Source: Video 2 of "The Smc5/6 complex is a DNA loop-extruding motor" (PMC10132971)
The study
The authors purify the budding yeast (Saccharomyces cerevisiae) Smc5/6 protein complex, a relative of cohesin and condensin whose molecular function was unclear, and watch with single-molecule fluorescence microscopy what it does to individual DNA molecules.

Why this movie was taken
It is part of the basic description of wild-type Smc5/6 with ATP, here without buffer flow. There are no cells. One linear 48.5-kilobase-pair lambda-DNA molecule, tethered to a passivated glass surface at both ends, is stained with Sytox Orange; only the DNA signal is shown, not the protein. Right: image of the DNA molecule, with a colour bar (blue low, red high intensity). Left: kymograph, in which each vertical line is the intensity along the DNA axis at one time point, with time running left to right; the green vertical line with the printed clock marks the current time. The clock reads 0.0 s in the first frame and 38.0 s in the last usable one. Exposure was typically 100 ms per frame, at 30 °C. Scale bar 2 µm.

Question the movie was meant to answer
Does the distribution of DNA along the tethered molecule change over time with Smc5/6 and ATP, and if so how?

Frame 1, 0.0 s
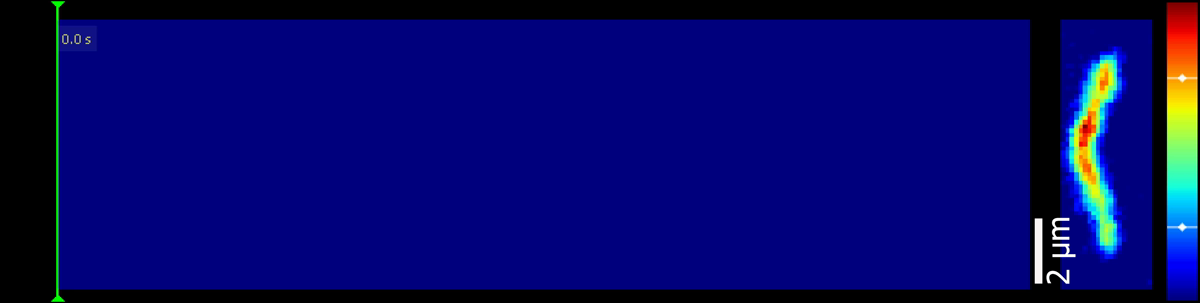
The system is a single lambda-DNA molecule held at both ends, offered to purified Smc5/6 and ATP. Smc5/6 is a ring-like ATPase: two long coiled-coil arms, Smc5 and Smc6, join at a hinge and carry ATPase heads bridged by the kleisin Nse4, with further Nse subunits attached. Its relatives condensin and cohesin use ATP cycles to reel DNA into growing loops; whether Smc5/6 does anything similar is what this experiment probes. Because Sytox Orange reports local DNA amount, a loop should appear as a compact spot that brightens while the DNA outside it dims, since the tethers fix the total. The protein is unlabelled here, so its presence and number must be inferred.

At 0.0 s the DNA is slack and broadly spread between its tethers. It spans about 6 µm, whereas 48.5 kb has a contour length of roughly 16 µm, so tension is low and there is ample DNA to be gathered. The molecule bows sideways, as a loose polymer does under thermal motion without flow. Its signal is moderately higher near the middle and upper end, but no single compact spot dominates. Such unevenness could be momentary coiling; one frame cannot exclude a very small loop. The kymograph is still empty.

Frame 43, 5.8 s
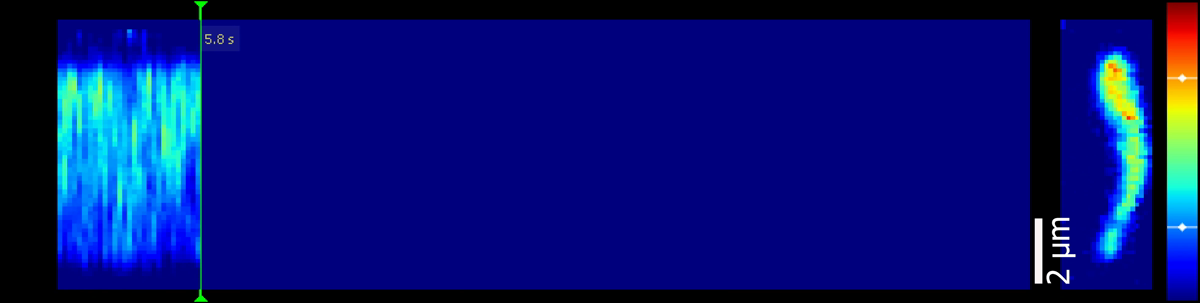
The DNA is still behaving as a slack polymer driven by thermal motion, with no sign yet that Smc5/6 is gathering it. Its densest stretch lies near the middle at first, in the upper part at 0.8 s, toward the lower end at 2.8 s and back in the upper half by 5.8 s, typically hopping about 1 µm between time points 0.2 s apart. A loop held by a protein should persist as one compact spot and grow at the expense of the flanking DNA. Here the kymograph stays broad, with streaks that last only a few time points, so the mid-molecule concentration at 0.0 s was probably momentary coiling.

The upper half is somewhat richer in signal on average, but this bias is diffuse and does not build steadily. At 5.2-5.4 s the DNA packs into the upper half and leaves a stretch below the middle thinly populated. The loss there is not just bowing off the measured axis, because DNA is sparse across the whole width of the image; motion out of focus could add to it. The gap has partly refilled by 5.6-5.8 s, which shows how strongly slack DNA can redistribute by itself. Smc5/6 may be absent, bound but inactive, or holding a loop too small to resolve; unlabelled protein cannot distinguish these.

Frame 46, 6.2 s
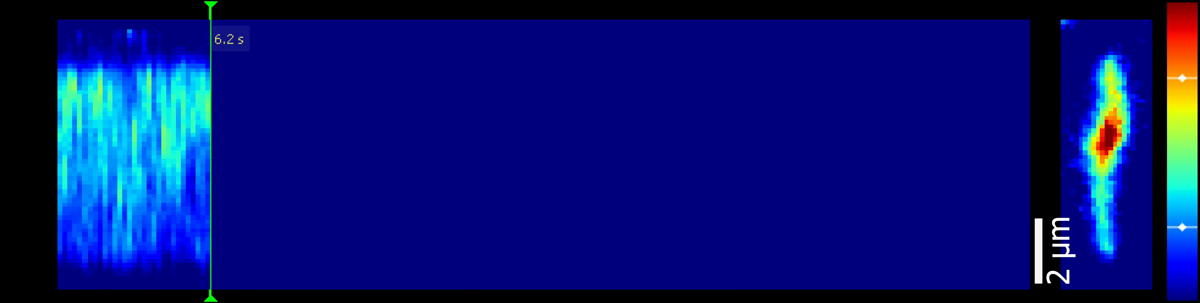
The slack DNA briefly packs into a dense cluster, but this is too sudden and mobile to be credited to Smc5/6 yet. At 5.8 s the molecule still bows sideways with a diffuse upper-half excess. By 6.0 s the bow has collapsed and DNA is concentrated about 1 µm from the upper tether, leaving the middle depleted. By 6.2 s the densest region lies near mid-molecule, over 1 µm away, and the upper stretch has thinned.

In other in vitro work, SMC motors reel in DNA at roughly a kilobase per second, so 0.4 s of extrusion would gather under 1% of this molecule, probably too little for such a bright cluster. Thermal coiling as the bow relaxes is the likelier source. A small loop carried along by the fluctuating chain remains possible, but the kymograph still shows a broad upper-half excess rather than a narrow, continuous track. Persistence over the next seconds would distinguish these.

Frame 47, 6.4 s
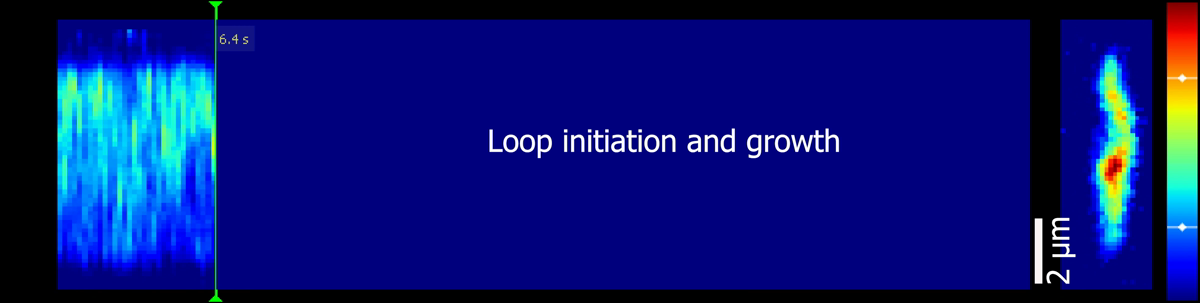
Smc5/6 may now be starting a loop: the authors mark "Loop initiation and growth" here, although growth cannot be seen over this 0.2 s. A dense DNA patch is still present, but it lies about 1 µm nearer the lower tether than at 6.2 s and its brightest core is somewhat smaller. DNA above it spreads out and bows sideways again, while the stretch just below becomes richer, so thermal motion still dominates the redistribution.

Dense patches already hopped about 1 µm per time point before the label appeared, so those at 6.0, 6.2 and 6.4 s need not be the same stretch of DNA. That does not rule out a loop. Smc5/6 bound to slack DNA would be carried along with the chain, and at the 1-2 kb per second reached by related motors (PMC7295573, PMC7316503) it would add less than about half a kilobase in this time, too little to resolve. A small, mobile loop and a thermal coil therefore still look alike. A spot that stays in one place and brightens while the flanking DNA thins would be the real test.

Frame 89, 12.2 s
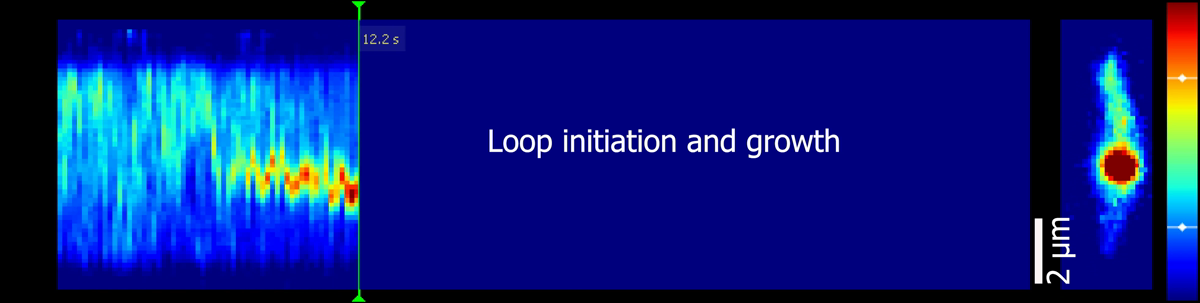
Smc5/6 is very probably extruding a loop: the DNA passes the test set earlier, gathering into one lasting spot while the flanking DNA thins. The start is hesitant. At 6.6 s the DNA is spread along the molecule again, so the patch at 6.4 s was thermal coiling or a loop too small to show. A compact spot appears just beyond mid-molecule at 6.8 s, weakens at 7.4 s, and from 7.6 s persists with only brief dimming. Its jumps between time points shrink from about 1 µm to about 0.2 µm, as expected once one stretch of DNA is held, and its kymograph track strengthens over the next few seconds. This gradual gain fits an ATP-driven motor adding DNA continuously.

Both arms dim together from about 7-8 s and lose roughly 35-45% of their signal by 12 s, perhaps 15-20 kb in 5 s. That is at or above the 2 kb per second seen for loops in frog egg extract (PMC7316503), but the estimate is coarse and more than one complex could be working. The spot moves about 0.5 µm toward the lower tether. Uptake from the upper arm alone would have pulled it upward, and from the lower arm alone would have carried it almost to the lower tether, so DNA is probably drawn from both sides, though slippage or sliding could contribute. The spot still jitters because the remaining DNA is slack. Without flow to stretch the loop open, protein-driven clumping would look similar, and the number of complexes remains unknown.

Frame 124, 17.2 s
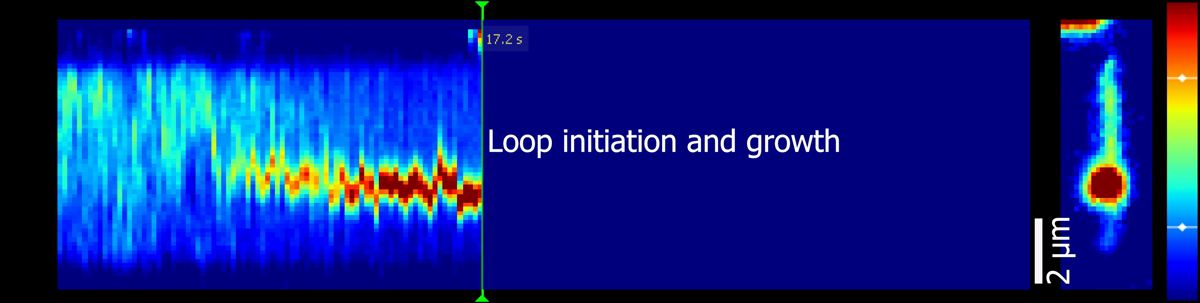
Smc5/6 most likely keeps enlarging the loop and then holds it, as the DNA spot strengthens while both arms continue to thin. The gain is clearest up to about 13.2 s, when the kymograph track becomes almost continuously saturated. Beyond that, the spot's brightness is a poor guide to further growth, so the dimming flanks are better: the lower arm thins until about 13 s and the upper arm until roughly 14-15 s, both to around half their starting signal, and then they change little. Geometry also limits the loop, because the DNA outside it must still span about 6 µm, which takes at least 18 kb. In frog egg extract, loops stopped when the outside DNA was stretched to about 65% of its length, a tension near 0.16 pN (PMC7316503). Here that would leave about 28 kb outside and 20 kb in the loop, close to what the arms suggest. Extrusion has probably slowed for the same reason, as the remaining DNA loses slack.

The spot still jitters, with a brief excursion toward the upper tether at 15.4 s and a return to a slightly lower position, which suits thermal motion better than loop slippage. If only the upper arm were feeding the loop, the spot should migrate upward; its lack of net upward drift agrees with the lower arm contributing too. The bright object beyond the upper tether also showed briefly at 2.8 and 7.6 s, so it is probably a neighbouring DNA that swings into view.

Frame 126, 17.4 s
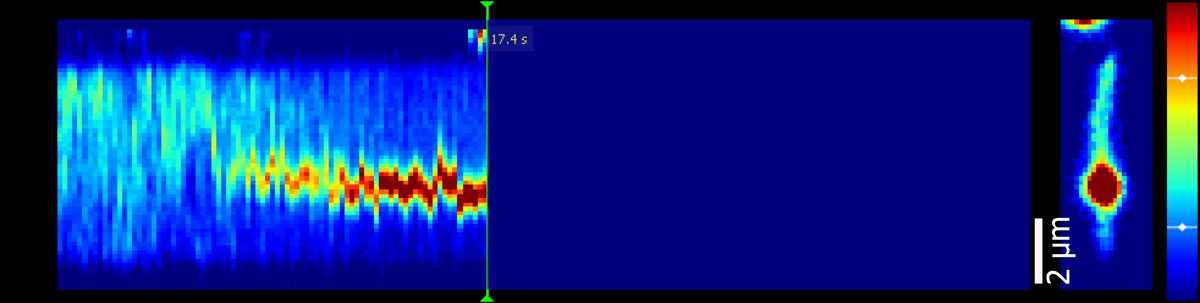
Smc5/6 probably still holds the loop, which did not visibly change over these 0.2 s: the compact DNA spot keeps its place along the molecule, about two-thirds of the way toward the lower tether, with no release of DNA into the arms. The authors' "Loop initiation and growth" label ends here, which fits the plateau inferred from the flanking DNA since about 15 s. The label's end does not itself show that the motor has stopped, because the spot is saturated and any gain expected in this time would be too small to see.

The upper arm swings slightly sideways and the loop shifts with it, so the DNA outside the loop is still loose enough for thermal motion. Tension has therefore probably risen only modestly, which is compatible with the very low stalling forces of related SMC motors. The lower arm's slight brightening is within frame-to-frame flicker and is not evidence of slippage.

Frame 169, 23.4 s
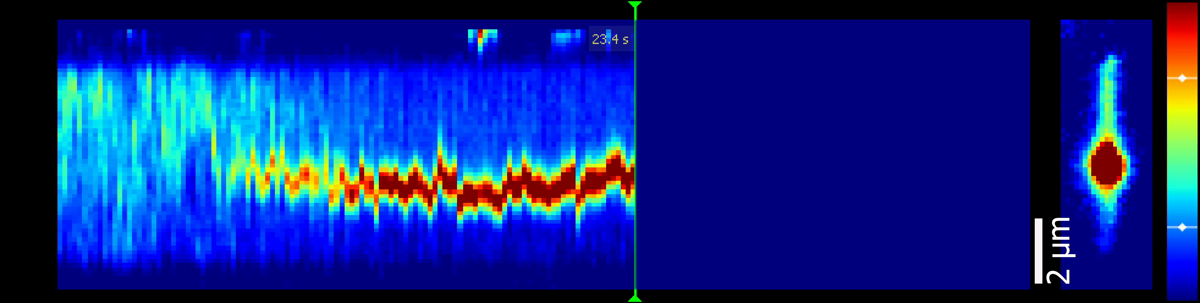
Smc5/6 most likely holds the loop over these 6 s, with little sign of further growth. The dense DNA spot persists as one continuous, saturated track. Its saturated area is about 10% larger after 18 s than at 14-17 s, while the upper arm stays level and the lower arm, if anything, fades slightly, so any late uptake is small and no release is seen. Large-scale slippage would have refilled the arms.

The loop jitters by about 0.2 µm, and this jitter loses its memory within about half a second. After a brief dip toward the lower tether at 21.0 s, however, the loop stays from 21.6 to 23.4 s on average about 0.45 µm nearer the upper tether than at 17-20 s. That outlasts the fast thermal jitter. Some DNA may have left the upper arm, either into the loop or through its base into the lower arm, but this would be only 1-2 kb and the arms' brightness cannot tell which; slow thermal wandering is not excluded. At 22.4 s the loop also swings sideways, so the remaining DNA keeps some slack. Whether ATP hydrolysis continues at this plateau, or the complex simply grips the DNA, cannot be seen.

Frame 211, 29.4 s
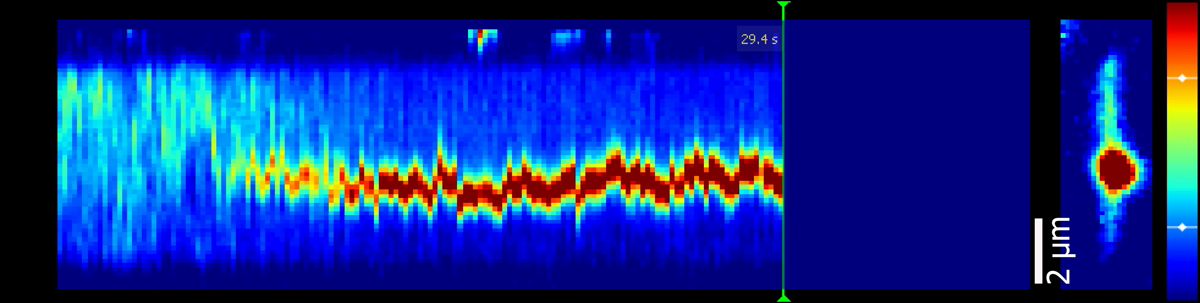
Smc5/6 most likely keeps holding the loop at a steady size while thermal motion carries it about. The saturated DNA spot remains unbroken, and neither arm progressively dims or refills. The loop swings back toward the lower tether at 24.2-24.6 s, but from 25 s it again averages about 0.4 µm nearer the upper tether than at 17-20 s. The earlier shift was therefore largely kept rather than averaged away. With the arms near constant brightness, a transfer of 1-2 kb from the upper to the lower arm through the loop base is a plausible cause, though slow wandering cannot be excluded.

At 24.4 s both arms bow sideways with the spot, so the DNA outside it retains some slack. At 27.4 s the dense DNA instead protrudes to the other side while the arms stay fairly straight, as a flexible loop swinging about its base could do, although a compact clump cannot be excluded. The spot's core weakens at 28.4 s, as the dense DNA swings sideways, and recovers at the next time point without the arms brightening, so this was probably a change in loop shape or focus, not DNA release.

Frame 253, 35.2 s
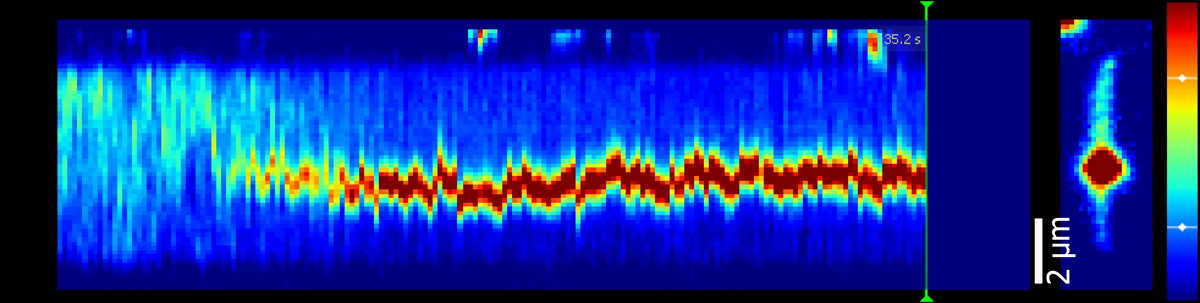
Smc5/6 most likely keeps the loop closed at a stable size: the saturated DNA spot stays unbroken and neither arm steadily gains or loses DNA. About 20 s have now passed since the flanks stopped dimming near 15 s, so whatever anchors the loop resists the pull of the slack DNA without obvious slippage. Balanced uptake and release would look the same.

Thermal motion still moves the loop along the axis. It dips toward the lower tether at about 33.2 s and quickly returns, and its average position is the same as in the preceding seconds. The dense DNA also protrudes to one side at 30.2 s and to the other at 34.2 s, while the arms stay near the axis. This strengthens the picture of a flexible loop pivoting about its base, though a compact clump remains possible.

The bright object beyond the upper tether keeps returning to the same place, which fits a neighbouring tethered DNA.

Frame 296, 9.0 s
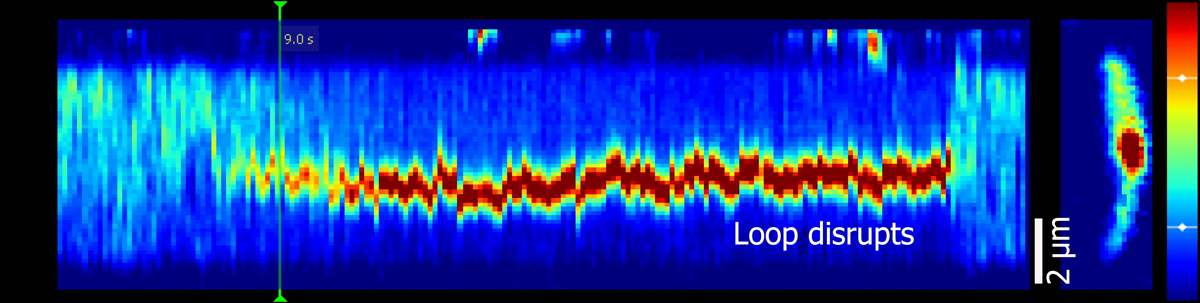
Smc5/6 has lost its hold on the loop: after about 20 s of stable holding, the gathered DNA returns to both arms. The dense spot survives until about 36 s. At 36.2 s it has already opened into an elongated, weaker core with refilled arms, and its saturated track ends within a few tenths of a second, whereas building it took several seconds. Such abrupt loss points to release of a DNA anchor rather than gradual slippage or motor reversal. Dissociation of the complex or opening of one DNA grip would look alike without labelled protein.

The freed DNA spreads along the molecule within roughly a second and bows freely again, with transient dense stretches near either tether. Both tethers hold, so the DNA itself did not break. This rapid, apparently complete reversal favours a loop over a sticky clump. No new loop forms by 39.2 s.

The compact spot at 9.0 s is the movie replaying early loop growth, not re-initiation.

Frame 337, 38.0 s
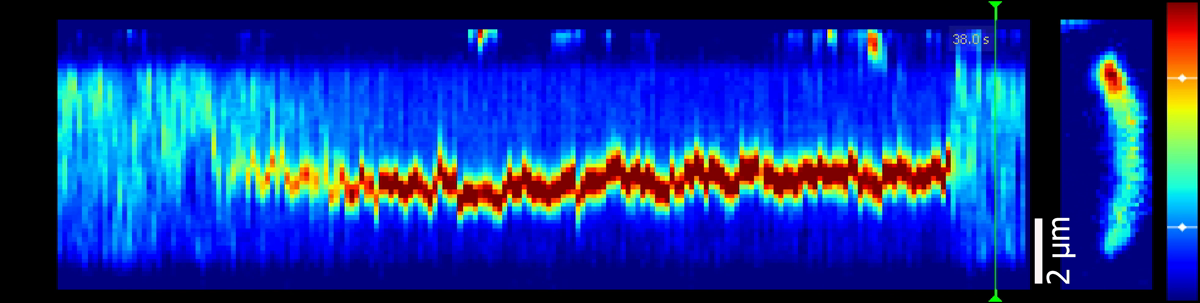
This stretch replays the recording already described, so it shows one Smc5/6 loop cycle again rather than a second event and adds no independent evidence. Smc5/6 most likely gathers DNA quickly and holds it for far longer: between 9.0 and 14.0 s the compact spot enlarges as the upper arm thins, then it persists through 33.0 s with little net gain.

The arms also report the mechanics. The molecule bows widely at 9.0 s, is straighter on average while the loop is held, and bows again at 38.0 s. Sideways excursions of the upper arm shrink by about a third during the hold, from roughly 0.26 to 0.17 µm, and return to about 0.29 µm after release, although single large swings still occur, as at 24.0 s. Loop growth therefore consumes slack, probably raising tension until extrusion slows, and loop loss returns that slack.

At 38.0 s, about 2 s after release, DNA is spread through both former arms, with a dense patch at the upper tether. The complete kymograph shows no lasting track there, so thermal coiling is likelier than a new loop. Whether Smc5/6 has left or remains bound but inactive cannot be seen without labelled protein.

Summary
Smc5/6 is a ring-shaped ATPase related to condensin and cohesin, seen here only through its effect on one stained, doubly tethered DNA. Until about 6 s the DNA behaves as a slack polymer: it bows, and its dense patches come and go, hopping about 1 µm between time points. The authors mark loop initiation at 6.4 s; the DNA is still spread at 6.6 s, a compact spot appears at 6.8 s, and from 7.6 s it persists. The spot brightens while both arms thin together, the lower until about 13 s and the upper until about 14–15 s, as expected if a motor reels DNA in. The arms end near half their starting signal, so the loop probably holds 20–25 kb, gathered at a few kilobases per second. Growth then stops or becomes very slow, probably because lost slack raises tension until the motor stalls; the arms bow about a third less while the loop is held. The loop persists for about 20 s, jittering thermally. It is intact at 36.0 s and open at 36.2 s, and by 38.0 s DNA again fills both former arms and bows freely. The tethers hold, so the DNA was not broken. Dissociation of Smc5/6 or opening of one DNA grip would explain this.

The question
Yes, the distribution changes. DNA spread along the molecule (0.0 s) concentrates into one spot from about 7 s, at the expense of both flanks (17.4 s). It stays concentrated (29.4 s), then redistributes rapidly at about 36 s (38.0 s). The complete kymograph answers this part clearly. The mechanism is answered only partly. Gradual growth, plateau and full reversal favour loop extrusion by Smc5/6, but without flow the loop is not stretched open, so clumping is not strictly excluded by this movie alone. Companion recordings of the same study support a loop: under side flow the gathered DNA stretches out as one loop on a narrow base, and labelled Smc5/6 binds just before the DNA spot forms and then sits on it. One molecule, unlabelled protein and no ATP-free control here leave ATP dependence, the number of complexes and the cause of release unresolved.

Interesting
First, growth takes seconds but loss only about 0.2 s, which suggests that an anchor lets go rather than the motor reversing. I am fairly confident of the asymmetry, less of its cause. Labelled Smc5/6 would show whether the complex leaves at release.

Second, both arms lose DNA in parallel and the spot stays near 55–65% of the way toward the lower tether, which uptake from one side alone would not allow without compensating slippage or a switch of direction. This suggests uptake from both sides, with moderate confidence. In the companion recording two labelled complexes bleach one after the other at the loop, so a pair is plausible here too. Integrated arm intensities from many molecules, with labelled complexes counted by photobleaching, would test it.

Third, the loop sits about 0.4 µm nearer the upper tether from 25 s to release than at 11–20 s. Its thermal jitter fades within half a second, so this is probably not jitter. About 1–2 kb may have passed from the upper to the lower arm through the loop base at constant loop size. Confidence is low to moderate, because this is one molecule and slow wandering is possible. Unsaturated imaging would test this, as would removing ATP, or swapping in a non-hydrolysable analogue, after loop formation.

